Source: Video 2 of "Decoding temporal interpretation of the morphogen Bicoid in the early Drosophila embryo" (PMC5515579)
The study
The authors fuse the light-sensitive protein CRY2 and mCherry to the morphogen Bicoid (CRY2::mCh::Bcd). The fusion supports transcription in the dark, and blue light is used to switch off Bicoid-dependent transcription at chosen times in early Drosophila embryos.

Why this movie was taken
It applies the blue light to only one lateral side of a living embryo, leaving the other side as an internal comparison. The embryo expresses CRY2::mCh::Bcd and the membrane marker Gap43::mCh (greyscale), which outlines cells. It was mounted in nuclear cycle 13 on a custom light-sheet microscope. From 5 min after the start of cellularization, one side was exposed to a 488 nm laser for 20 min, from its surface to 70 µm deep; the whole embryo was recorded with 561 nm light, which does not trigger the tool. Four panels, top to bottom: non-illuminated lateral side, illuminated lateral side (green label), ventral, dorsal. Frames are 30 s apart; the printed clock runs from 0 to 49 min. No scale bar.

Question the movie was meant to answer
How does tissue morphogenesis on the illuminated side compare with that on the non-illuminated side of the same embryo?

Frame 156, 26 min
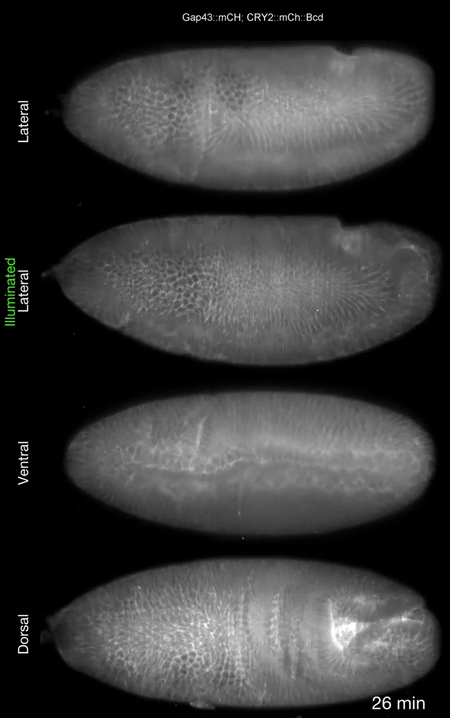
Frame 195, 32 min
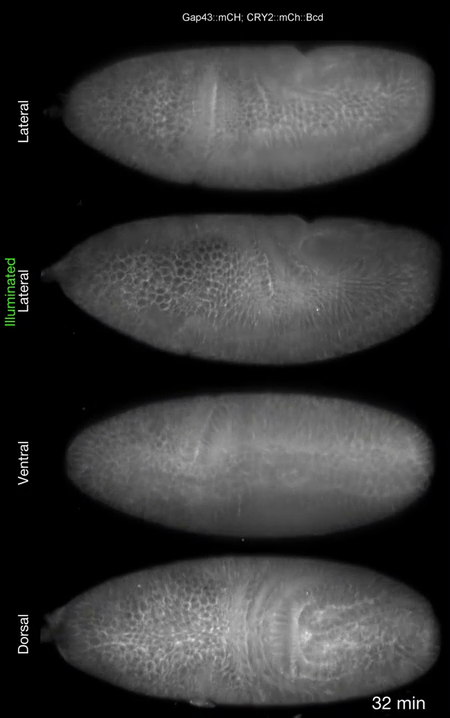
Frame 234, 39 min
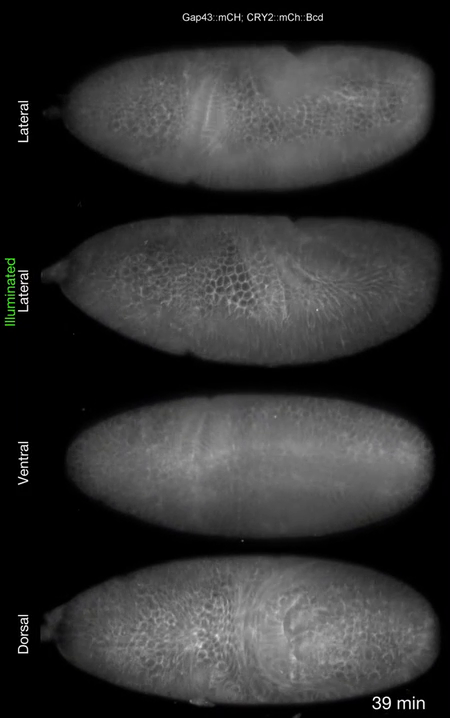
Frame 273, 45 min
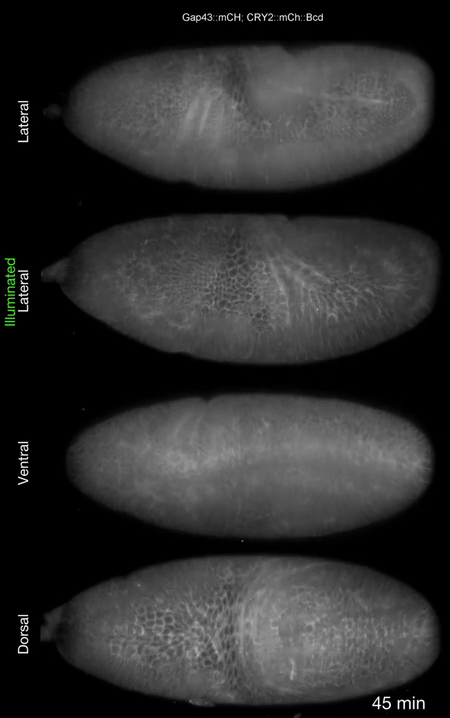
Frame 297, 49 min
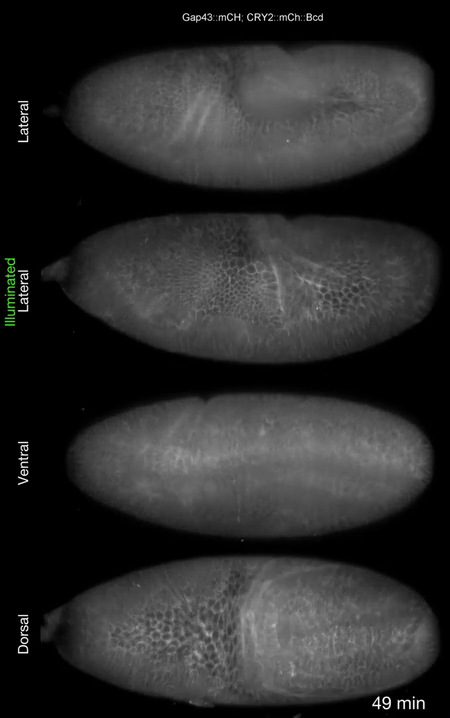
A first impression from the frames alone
Ventral midline steps and bows toward the non-illuminated side. Seen: the seam is almost straight at 18-19 min. By 22-26 min it jogs near the end of the half-furrow, and behind it the seam lies closer to the control side. Later a diffuse midline band in the trunk appears arched the same way up to 49 min. Inference: the control flank converges more than the lit flank, so the midline may be a sensitive internal gauge of unequal convergent extension. A local pull by the half-furrow could explain the jog but less easily the long bow. The late band is dim and may not be the same structure.

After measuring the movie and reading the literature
One-sided head fold, and a kinked belly midline
In one fly embryo whose head-trunk fold formed at first on only one side, the straight belly seam bent into an S at that level as the fold appeared; tissue was moving in unequally from the two flanks there, but whether the one-sided fold caused the bend is untested.

The decisive tests cannot be run here: one embryo is shown of a stated seven, no dark embryo is filmed in the same view, and furrow loss is not separated from other effects of losing Bicoid or of blue light. What follows describes that one embryo.

When the mesoderm folds inward, a fly embryo closes along a ventral seam that is normally close to straight. Here Bicoid was switched off on one side, and at first only the other side made the cephalic furrow, the fold between head and trunk. The first reader saw the seam bend.

The bend is real. From about 20 min an S-shaped step grows at the inner end of the half-furrow. Raw ridge positions give 11 pixels by 25.5 min, the tracked path 13 pixels, 3.6% of embryo length, by 28 min, and optical flow agrees in sign at four settings. The posterior seam stays still meanwhile, so roll or drift cannot make the step. But about 4 pixels of drift toward the control side behind the furrow came earlier, at 15-19.5 min, before the furrow ridge rose.

The late half of the claim fails. After about 33 min the seam has no contrast, and the arched band seen to 49 min matches a shoulder band already present beside the seam.

The seam's shape follows the balance of inflow from the two flanks. The match is absent at 14-17 min and present after 19.7 min, when the control furrow also appears. It is a match of shape, not size: the flanks predict under 2 pixels at x=250 where flow sums give nearly 10. Seam and flanks are one sheet, so this does not show what drives what. The furrow's ventral end also strengthens only after the step has begun, which speaks against a simple pull from it. Axial displacement beside the bow is nearly equal on the two sides (16.3 versus 17.3 pixels), though the control side stretches somewhat more (41 versus 34). Unequal trunk extension is therefore unlikely to be the main cause, not excluded.

Controls are thin. Of two comparison embryos in stills, neither has the sharp step, but one bows by about 2% of length, as much as the broad bow here. Only the sharp step stands out.

The source says nothing about the midline in the passages and figures read. The nearest paper, PMC12527943, reports later midline distortion after the furrow is blocked on both sides. This is a new case of a known kind; early onset with one furrow left is what remains new. The other six embryos would show whether direction follows the remaining furrow.

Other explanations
(1) Ordinary midline wobble, or unequal furrow timing unrelated to the one-sided treatment (about 25%). FOR: 1 of 2 comparison embryos in Fig 6-S1, the illuminated one (H'), bows smoothly by roughly 2% of length by eye, as much as the 2.3% broad bow here; drift toward the control side precedes the furrow. AGAINST: 0 of those 2 embryos shows so sharp a step at furrow level, but these are stills and the dark series ends at 10 min, when the step here was only starting.
(2) One-sided change in convergent extension from altered Bicoid patterning, or a blue-light effect (about 12%). FOR: control half narrows more relative to the seam at most levels; stretch at x=230-330 is 41 px control and 34 px lit; at x=350-390 control-flank tail-ward motion is greater (46, 47, 30 against 36-37, 20, 8 px from x=350), though panel curvature and low lit-side contrast confound it. AGAINST: mean axial displacement nearly equal beside the bow; the bow is local.
(3) Whole-embryo roll or drift (<5% for the step). AGAINST: opposite motions at x=210 and 250 with a still posterior after 19.5 min, stable outline. A small roll could explain the 2-4 px drift before 19.5 min.
(4) Projection, fusion or brightness artefact (<5% for the early step; preferred for the late 'bow'). The lit side is dimmer, so the brightest late band sits on the control side.
(5) Whole germ-band twist. AGAINST: its dorsal front stays roughly centred by eye; not measured.

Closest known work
Nearest: PMC12527943 (opened, passages; figures and videos not seen), Dey et al, Nature 2025. Same: optogenetic loss of the cephalic furrow gives ventral midline distortion or rotation after a straight ventral closure, often with asymmetric head-trunk buckling (Opto n=5, sham n=4); also in btd mutants and RNAi. Differs: that assay blocked the furrow on both sides by Rho1 inhibition; distortion is variable, about 1.5 h after gastrulation onset, and linked to buckling. Its one-sided blocks were imaged laterally and scored for buckling; no midline result for them in passages read. Left as new: one embryo with one remaining furrow, an S-shaped step starting as that furrow appears, and flank motions measured with it.
PMC12527948 (opened, passages), Vellutini et al, Nature 2025: the furrow absorbs compression from germ band extension and mitotic domains; cites the midline result above; no one-sided case in passages read.
PMC5515579 (source, opened): one-sided furrow loss, no midline in passages read.
PMC4846315 (not opened; abstract hit): embryo-scale gastrulation mechanics.

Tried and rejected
Unconstrained ridge picking over the full strip jumped to shoulder bands after about 24 min; replaced by a continuity-constrained path and optical flow, then rechecked with raw ridges in a narrow window, where one point at 25.5 min still jumped (476 at x=280-300). Lateral panels were not used to compare extension because the lit view shows the ventral furrow at its lower edge and the control view does not. Late-midline measurement dropped for lack of contrast. Pull by the visible ventral end of the half-furrow as the trigger was weakened: that end strengthens after the step starts. Whole germ-band twist not supported by eye. Video 1 unusable.

